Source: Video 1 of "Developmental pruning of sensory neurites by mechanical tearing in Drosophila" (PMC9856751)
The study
The authors image sensory neurons of the Drosophila body wall, called class IV dendritic arborization (c4da) neurons, in living early pupae. These neurons are known to prune their larval dendrites during metamorphosis while the cell itself survives. The authors ask how dendrites become separated from the cell body.

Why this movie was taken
It belongs to a set of short live recordings, made in 1-h windows between 5 and 12 h after puparium formation (APF), to look closely at primary and secondary dendrites near the cell body. One c4da neuron is labelled with ppk-CD4::tdGFP, a membrane-targeted GFP expressed in these neurons; no mutation or treatment is stated. Single panel, shown in inverted grey, so dark means GFP signal. Surrounding tissue is not labelled. One frame per minute for 30 min, starting at 7 h APF; the printed clock counts minutes from the start of the recording. Such recordings were made on an inverted confocal microscope with a 40x oil objective. No scale bar is visible in the frames shown; whether frames are projections is not stated for this movie.

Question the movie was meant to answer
How do the shape, position and continuity of the dendrites near the cell body behave over this half hour?

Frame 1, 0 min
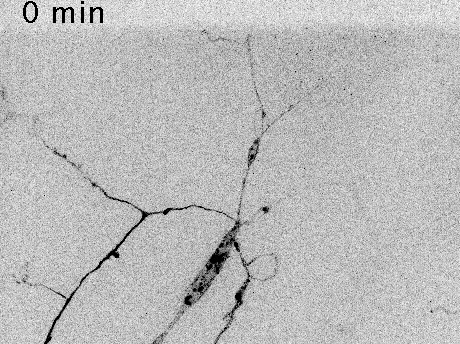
A c4da neuron spreads long, branched sensory dendrites beneath the larval epidermis and sends a single axon to the central nervous system. At the onset of metamorphosis, ecdysone starts a pruning programme that removes these dendrites but spares the cell body and axon. Earlier work describes local loss of microtubules, thinning of proximal dendrites and severing near the soma (reviewed in PMC11267989), after which the detached arbor fragments and is cleared. What actually breaks the dendrite is the question here. CD4::tdGFP marks the neuron's membrane, so it reports dendrite outline and continuity, but not the cytoskeleton or the tissue the dendrites lie on.

At 7 h APF the arbor is still largely connected, but its calibre is very uneven. Several branches converge at one end of a broad, spindle-shaped compartment filled with bright membrane puncta. This is most likely the elongated cell body: early-pupal c4da somata have this spindle form, with dendrites fanning from one end, and here the other end tapers into a single process, probably the axon. One dendrite leaves this junction as a thin neck and thickens toward its fork; another runs through a narrow shaft into a smaller, vesicle-filled swelling. Beads, short side stubs and a fine looped branch suggest remodelling is under way. The thin necks are plausible sites of severing, though no clear break is visible yet near the junction.

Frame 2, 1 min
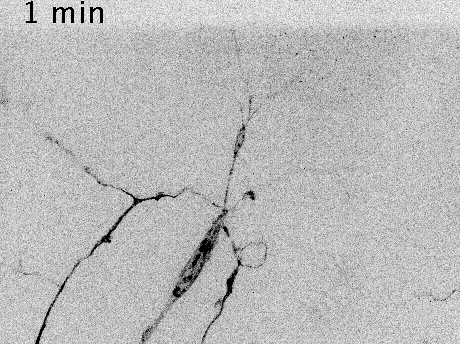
The dendrite running from the junction to the fork looks weaker along its proximal stretch but probably has not lost its connection. One minute ago this stretch was a smooth, continuous arc; now it is faint, with a sharp kink where it meets the thicker part near the fork. Some CD4::tdGFP still runs through the faint stretch, and fine branches elsewhere dimmed in the same minute, so a focus change as the neuron moved explains it at least as well as local thinning. Severing is not established.

The whole neuron also shifted by nearly a fifth of the fork-junction distance, while faint background specks, perhaps on the pupal case, held still. The neuron therefore moved within the animal, probably with its tissue, rather than with the stage. The shift is not perfectly uniform: the fork came slightly closer to the junction, which would put slack in the dendrite and could explain the kink. Mechanical strain from surrounding tissue is therefore worth considering alongside internal disassembly, but one step cannot separate them. The slender shaft to the smaller swelling remains connected, and the large compartment keeps its puncta and overall form.

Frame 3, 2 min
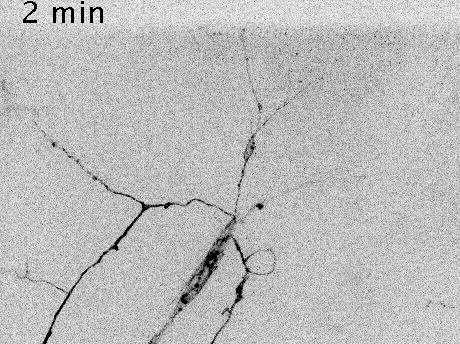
The dendrite between the junction and the fork is intact: CD4::tdGFP traces it as a thin, unbroken line, and the nearby branch carrying the loop is sharp and continuous as well. Both sharpened in the same minute, as a return to focus would produce and membrane regrowth would not. What persists is the calibre step, a slender proximal stretch feeding a thicker fork, and the bend between them. Thinning and bending are thus present here without severing.

The neuron was carried part of the way back, probably by the underlying tissue. Fork, junction and large compartment moved nearly together, so the fork dendrite gained little further slack. The smaller swelling kept its distance from the junction to within a few per cent, so no clear compression shows along that axis. The connecting shaft is beaded but continuous, and no fragment has separated near the junction.

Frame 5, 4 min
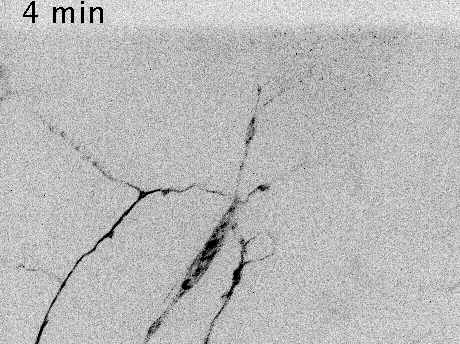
The dendrite bearing the loop dims close to where it emerges from the large compartment, but it is probably still attached. This short proximal stretch was thick and continuous at 2 and 3 min; at 4 min CD4::tdGFP leaves an apparent gap, with a few puncta on the compartment side and a knobbed tip on the loop side, yet a faint signal above background remains between them. The dimming coincides with a sudden reversal of the neuron's displacement, about twice the previous minute's and close to a third of the fork-junction distance. A tug from the underlying tissue could snap a weakened neck.

Severing is not supported, because the fork dendrite's proximal stretch and several distal branches also dimmed, pointing to tilt, defocus or movement during imaging. The ends have not retracted; instead, the loop's upper attachment lies closer to the compartment, while its two attachments have spread apart. That local distortion fits strain but also movement during imaging. Persistence of the gap will decide. The fork dendrite remains faintly traceable, and the swelling stays about as far from the junction.

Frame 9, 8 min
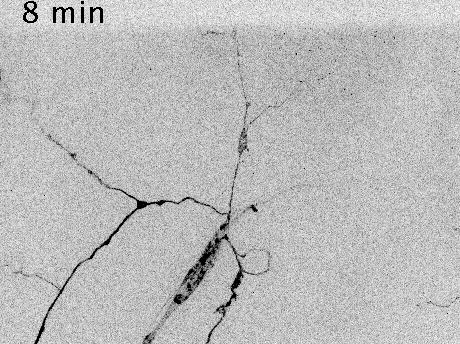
The dendrites stay attached while the cell body rocks against them. CD4::tdGFP traces the loop-bearing dendrite back to the large compartment at 5 min and in every minute since; at 8 min it is sharp and unbroken, which rules out severing at 4 min, since rejoining a cut dendrite within a minute is improbable. The fork dendrite is also continuous up to the junction.

Between 6 and 8 min the large compartment, the swelling and the bulb swung together by roughly 7% of the fork-junction distance and back, while the fork and loop-bearing dendrite barely moved. This suggests that neighbouring parts of the arbor ride on tissue moving differently, although imaging at different depths at slightly different moments could contribute. The fork ends a little closer to the junction, and the dendrite between them becomes wavier, with a sharper bend beside the junction. Below the loop, the thick stretch grows more crooked around its side stub. Slack imposed by deforming tissue could cause this, though intrinsic remodelling or tilt remains possible. The smaller swelling lies slightly farther from the junction on a straight shaft, so any strain is not simple uniform compression. A bright bead partway along that shaft at 5 min is replaced by one beside the junction at 6 min, perhaps a membrane cluster moving toward the cell body.

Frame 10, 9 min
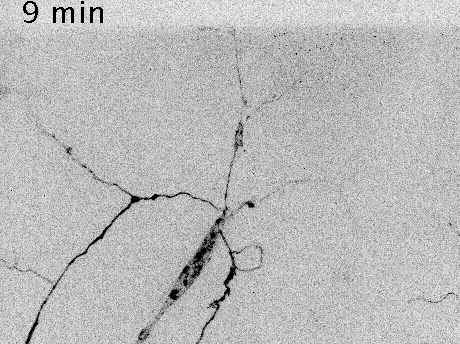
The dendrites near the cell body have partly relaxed rather than moved closer to breaking. The fork sits slightly farther from the junction than a minute ago, and the dendrite between them is smoother, its sharp bend beside the junction softened. Bending that eases this quickly fits fluctuating slack as underlying tissue moves, better than steady structural collapse, though tilt could contribute.

The neuron is displaced again, unevenly: the loop-bearing dendrite moved farther than the large compartment, so the two now lie closer together with their own shapes little changed. This again suggests tissue deforming locally beneath the arbor. CD4::tdGFP dims where the fork dendrite and the loop-bearing dendrite meet the junction region, but such dimming has reversed before and neither shows a retracting end.

A fine process continues beyond the bulb, so the "bulb-tipped branch" is probably a longer dendrite with a swelling on or beside it.

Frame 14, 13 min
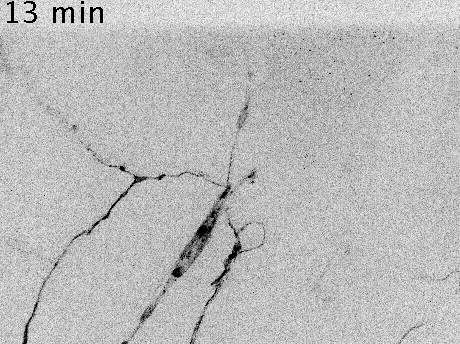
The dendrites near the cell body stay connected while membrane is redistributed within them. At the fork, a swelling emerges toward the outer branch by 11 min, spreads along it at 12 min and is a separate bead at 13 min, leaving the fork slimmer. This stepwise outward movement suggests membrane shifting into a varicosity, an early form of beading rather than a break. The bulb beside the junction changes from compact to irregular, and puncta in the large compartment gather into a larger clump, probably through vesicle movement.

The neuron shifts abruptly between 12 and 13 min, by about a third of the fork-junction distance, while that distance barely changes. The smaller swelling also keeps its distance from the junction to within a few per cent, so most of the neuron is carried nearly as a unit. The loop-bearing dendrite, attached at 12 min, dims again near the compartment, but signal remains there and much of the arbor dims too. As at 4 min, the dimming comes with a large displacement, so defocus or movement is likelier than severing.

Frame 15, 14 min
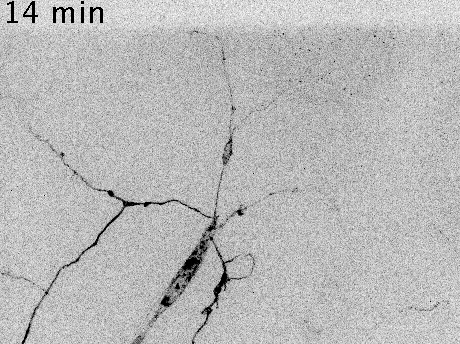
The loop-bearing dendrite is firmly joined to the large compartment: CD4::tdGFP traces a sharp, unbroken proximal stretch ending in a small punctum at the compartment's edge. The fine distal branches sharpened with it, as expected if the neuron moved back into focus. The fork dendrite is also continuous to the junction.

Below the loop, the thick stretch is crooked again, as it was at 11 and 12 min, and consists of lumps joined by narrower segments, with short side spikes. It looked straighter at 13 min, when the neuron was displaced, so its bending probably follows the position of the tissue, although intrinsic beading and sharper focus may add to the lumps. The neuron moved nearly all the way back along the same axis, by more than a third of the fork-junction distance. The smaller swelling ended slightly nearer the junction, while the fork's distance did not clearly change, so any shortening is local. The outer bead beside the fork persists without advancing, which supports a real varicosity whose outward movement has paused.

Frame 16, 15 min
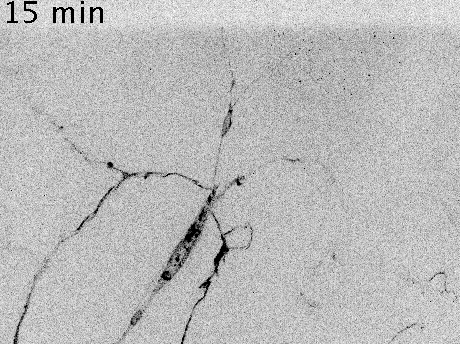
The thick stretch below the loop is drawn out again as the neuron swings: its lumps now sit farther apart along a straighter dendrite, with a narrower segment between them. The bunching seen at 14 min has therefore partly reversed, which favours slack that comes and goes over steady intrinsic collapse. The whole neuron was carried back near its 13 min position, about 30% of the fork-junction distance away along the same axis, so the movement is an alternation rather than a steady drift. The large compartment changed length by only about 1%, too little to show stretching. Intermittent contraction of body-wall muscle would produce such a swing, but the source is not visible here.

The attachments hold. The loop-bearing dendrite tapers into the compartment without a gap, and the fork dendrite still reaches the junction. The fork and the smaller swelling keep their distances from it. The fork dendrite looks thinner and jagged, but motion probably contributes. The outer bead stays in place and looks rounder, on a slender link to the fork, consistent with a stable varicosity.

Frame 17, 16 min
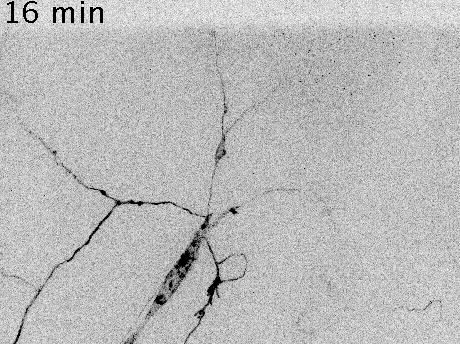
The neuron remains connected after swinging back along the same axis, by roughly a third of the fork-junction distance, to near where it lay at 14 min. Four large swings in four minutes have not broken these dendrites, so abrupt movement alone does not do so at this stage. The fork dendrite is again a smooth, unbroken line to the junction, with a slightly longer span; its jagged look at 15 min was mostly motion, not structural damage. The loop-bearing dendrite still reaches the compartment through a thin, hooked end. Beyond the smaller swelling, two fine branches are traceable again, so their earlier faintness was not loss.

The large compartment keeps its length to within about 2%, and the smaller swelling has become more compact. The return to nearly the same place and form suggests elastic tissue movement. The loop's attachments sit a little farther apart, so deformation is still uneven. The outer bead has changed from round to spindle-shaped without advancing, consistent with a stationary varicosity that changes shape.

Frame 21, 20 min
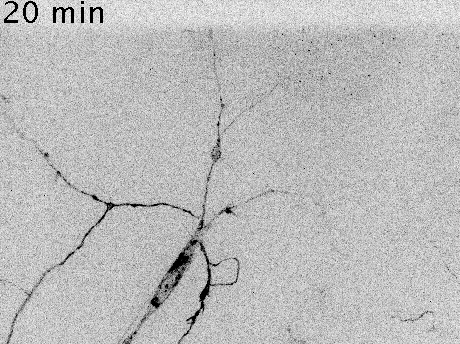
The loop-bearing dendrite is being drawn out and evened, while all the main branches stay joined to the cell. Between 18 and 20 min its proximal stretch thickened into a smooth arc into the large compartment, and the lump below became longer and slimmer, now lying beyond the loop's lower attachment. The loop's attachments also spread slightly apart. Easing slack could straighten the dendrite, but the added CD4::tdGFP near the compartment suggests membrane also redistributed, unless focus improved.

The neuron moved far less from minute to minute than before. The smaller swelling kept its distance from the junction, but the fork drifted a few per cent farther away, mostly between 18 and 19 min. The fork dendrite is now straighter than at 8-13 min while its traced length is almost unchanged, so slack is being taken up and the dendrite may be coming under more tension. Beads on it still remodel in this calmer spell: those just inside the fork flattened out, the outer bead held its place, and another appeared farther along the outer branch by 19 min. Beading therefore seems reversible and partly intrinsic. At 20 min the fork dendrite's tip at the junction is somewhat fainter but clearly continuous.

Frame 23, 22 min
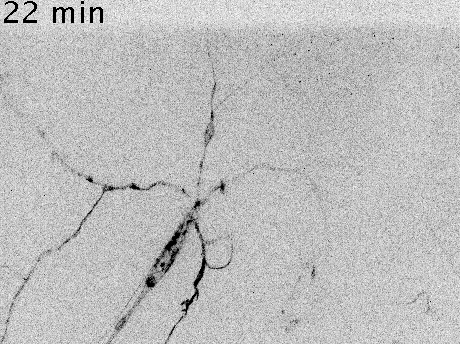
The fork dendrite's link to the cell body is failing, although a complete break is not yet shown. The smooth line of 20 min is kinked by 21 min, with a hooked tip near the junction and only about half the earlier signal in the link. At 22 min the thread across that stretch is barely above background. The neuron is displaced in both frames and other fine processes dim, so focus contributes and severing remains unproven.

The fork has come about 4% closer to the junction while the dendrite's traced length is unchanged, so slack can account for much of the new waviness. Tissue movement could supply it, or a yielding link could let the dendrite relax. CD4::tdGFP meanwhile gathers into a bead just inside the fork where beads had flattened, supporting reversible redistribution of membrane. Of the two branches beyond the fork, the thicker one thins markedly, losing roughly half its signal since 19 min, so the change is not confined to the neck.

The loop-bearing dendrite stays attached, but its proximal stretch is thinner again and its thick segment begins at the loop's lower attachment, so the evening seen at 20 min did not last. The angular loop has rounded, and the smaller swelling has lengthened as displacement resumes, consistent with local strain.

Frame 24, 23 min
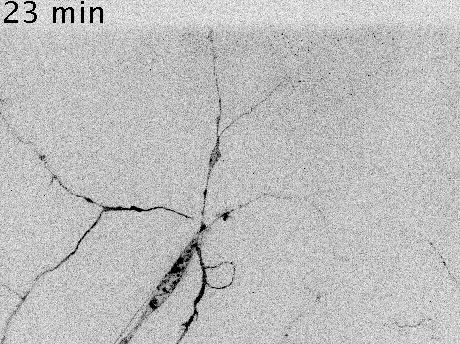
The fork dendrite now shows the strongest sign so far of separating from the cell body. It ends in a sharp, tapered tip just short of the junction, and no signal above background spans the gap. Fine distal branches and the loop came back into clear view in the same minute, so general defocus is a poor explanation, although a tilted or very thin link could still be hidden. Severing is likelier than before but needs persistence.

The fork and junction moved apart by about 6-9% of their spacing, and the dendrite straightened from wavy to nearly smooth. That fits stretching by uneven tissue movement, which could break a weakened neck, but the link had already faded over the two minutes before, so the stretch may have finished a break rather than started it. The tip has not recoiled toward the fork, so if cut, the dendrite is probably held by its substrate. Its inner bead has spread into a longer thickening, again showing membrane redistribution, while the thicker branch beyond the fork remains thinner than at 19 min even in this sharper frame.

The loop-bearing dendrite and swelling shaft remain attached, while the loop's attachments drew closer together.

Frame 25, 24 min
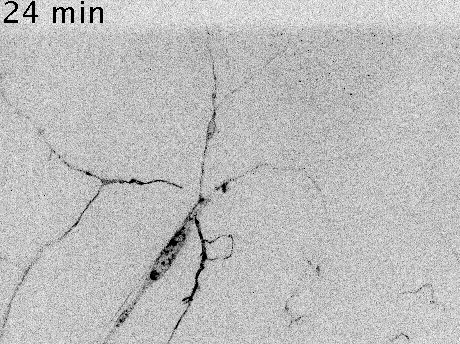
The fork dendrite has probably now been severed from the cell body. Its gap at the junction persists and has grown by about half, although the fork and junction moved no farther apart, so stretching between them cannot explain the widening. The dendrite beyond its last bend is shorter, while the rest keeps its contour. The cut end therefore seems to be retracting or losing membrane locally, without elastic recoil of the whole dendrite. The tip is sharp, although a tilted, very thin link could still be hidden. At 23 min it had not yet drawn back measurably.

The thin link of the dendrite bearing the bulb has dimmed beside a short stub on the bulb, but faint signal above background still joins it to the junction and their spacing is unchanged. Nearby distal branches and the smaller swelling dimmed too, so defocus during another large displacement is the likelier reading. The swelling's shaft stays joined, and the loop-bearing dendrite still reaches the compartment's edge. Equally large displacements did not break dendrites earlier, so movement alone is not a sufficient explanation.

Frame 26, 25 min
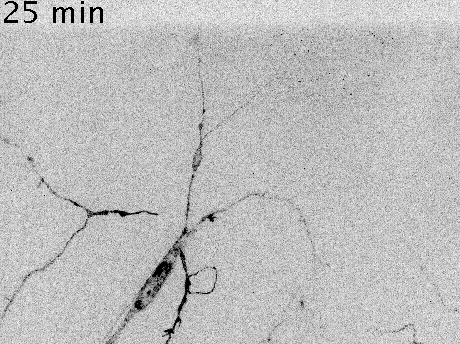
The fork dendrite has almost certainly been severed from the cell body, and its cut end is retracting toward the fork. The gap at the junction widened by nearly another half, while the fork and junction came no farther apart, so shortening of the dendrite rather than tissue stretching opened it. The tip remains sharply outlined, and neighbouring fine branches became clearer, making defocus a poor explanation. The stretch between the inner bead and the tip shortened as the bead and the segment beside the fork filled out. Membrane from the retracting end is probably being taken up there, although relaxing tension could also contribute. The thicker branch beyond the fork has meanwhile dropped to less than half its 19 min signal, so it may be giving up membrane as well.

The bulb-bearing dendrite stays attached: CD4::tdGFP traces its faint link to the junction more clearly. The swelling shaft and loop-bearing dendrite also remain attached despite another large displacement. Separation is thus local to one dendrite. It was not the faintest attachment: before its link faded, the fork dendrite carried more CD4::tdGFP near the junction than the bulb's link or the swelling's shaft. Thin membrane calibre therefore does not predict where the break falls; hidden cytoskeletal weakness or uneven load may matter more.

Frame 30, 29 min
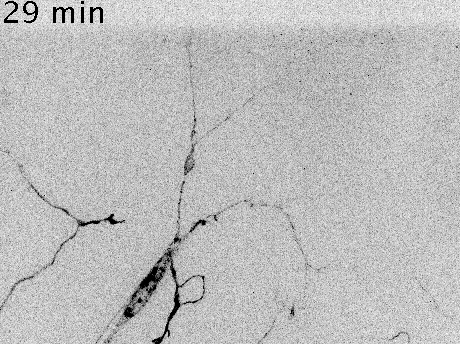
The fork dendrite is now clearly severed from the cell body, and its cut end has shortened toward the fork. The stump has lost about a third of its length since 25 min while fork and junction kept their spacing. Retraction was fastest to 27 min, then nearly stopped. The stump thickened as it shortened, then grew a knobby side projection beside its thin tip. This gradual, slowing collapse suggests a slack or contracting end bunching its membrane, whether by released tension or intrinsic beading; CD4::tdGFP cannot separate these. No matching stump is evident at the junction, so the break probably lay close to the cell body. The two branches beyond the fork remain traceable, so fragmentation has not visibly followed, but the formerly thicker one carries only about half its 19 min signal while the stump has gained roughly half as much again. The detached piece is therefore redistributing its membrane toward the fork, or the thinning branch is losing some of it.

The swelling shaft and loop-bearing dendrite remain attached despite further displacement. The latter's thickest part has shifted to the loop's lower attachment, and the bulb has drawn out into several lumps, so membrane remodelling continues without severing there.

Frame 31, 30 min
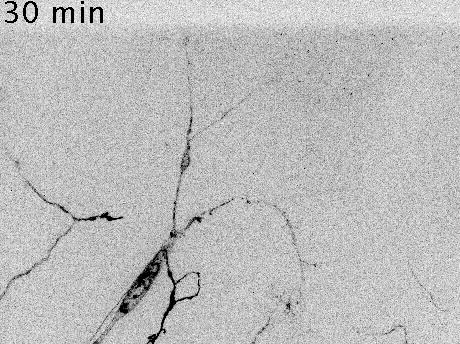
Retraction of the severed fork dendrite has paused. The gap to the junction persists while fork and junction keep their spacing, so the break now rests on several minutes of evidence rather than one dim frame. The stump is no shorter than a minute ago. Its side projection has flattened into the shaft and its thin tip reaches slightly farther, so the stump membrane is still remodelling, though the tip change is too small to call regrowth. Retraction has slowed after its early burst, as released tension or local membrane bunching would predict. Both outer branches remain traceable, but the one that was thick until about 19 min is now thin and faint, so the detached arbor is changing well beyond the cut.

The swelling shaft is continuous, the bulb's link to the junction is faintly visible, and the loop-bearing dendrite stays attached. Over this half hour, repeated displacement, bending and reversible beading affected several dendrites, but only one clearly separated. It was not the one with the faintest attachment, so visible calibre does not explain the choice. Uneven load, or a weakness CD4::tdGFP does not report, could have decided it; neither is proven.

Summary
Ecdysone is known to make c4da neurons discard their larval dendrites while the cell survives. Here CD4::tdGFP reports membrane outline, not microtubules or surrounding tissue. From 0 to 20 min the dendrites stayed attached to the cell body, though thin, bent and unevenly filled. The neuron swung to and fro repeatedly, by up to about a third of the fork-junction distance in a minute, and also drifted slowly; beads formed, flattened and changed shape. Apparent gaps at 1, 4, 13 and 24 min (in the fork, loop-bearing or bulb-bearing dendrite) kept some signal, came with displaced, dimmer frames and recovered within a minute or so, so they were most likely defocus or movement. The fork dendrite's link to the junction faded at 21-22 min and was gone at 23 min, when fork and junction were farther apart than at 8 or 15 min. Its cut end then retracted, fastest until 27 min, and thickened; by 30 min the stump had lost nearly half of its 23-min length. The branches beyond the fork stayed connected to each other, but the thicker one lost more than half its signal from about 20 min on. The loop-bearing dendrite and swelling shaft remained attached, as did, faintly, the bulb-bearing dendrite.

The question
The movie answers this clearly for description and only partly for mechanism. Near the cell body, dendrites bend, thin, bead and shift with the neuron while staying continuous, as at 8 and 15 min. One then separates at its proximal neck: the link is clear at 20 min, about half as bright at 21 min and barely above background at 22 min; a tapered tip ends short of the junction at 23 min, and the gap widens at 24-25 min and persists to 30 min. From 23 to 30 min fork and junction keep nearly constant spacing, so retraction opened the gap. Before the break the fork drifted a few per cent away and its dendrite straightened; it slackened as the link faded, then was pulled out by about 6-9% at 23 min. Stretching is therefore plausible, but the link was already failing. It was also not the faintest attachment. One event, without cytoskeletal or tissue markers, cannot distinguish tearing from local disassembly.

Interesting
1. The severed dendrite shortened mainly at its cut end, slowing as it thickened, while the thicker branch beyond the fork thinned. This could reflect released tension, cortical contraction or membrane gathering near the fork. Retraction and thinning are secure; their cause is not, and the thinning began before the break was complete. Laser-cutting necks before and during pruning, with actin and myosin reporters, would compare recoil with active shortening.

2. Beads on the fork dendrite flattened and re-formed before separation, notably at 18–22 min. Beading may therefore be reversible membrane redistribution rather than commitment to severing. I am moderately confident, as focus affects small beads. Faster volumetric imaging with membrane, microtubule and calcium reporters could test this.

3. The neuron alternated between positions along one axis, most clearly at 12–16 min, and parts of the arbor moved differently: at 6–8 min the cell body swung while the fork stayed. Faint background specks, perhaps on the pupal case, stayed almost fixed, which argues against stage drift. Muscle contraction may load the dendrites intermittently, but the source is a guess. Imaging labelled muscle and epidermis together, then silencing muscle, would show whether movement and severing fall together.

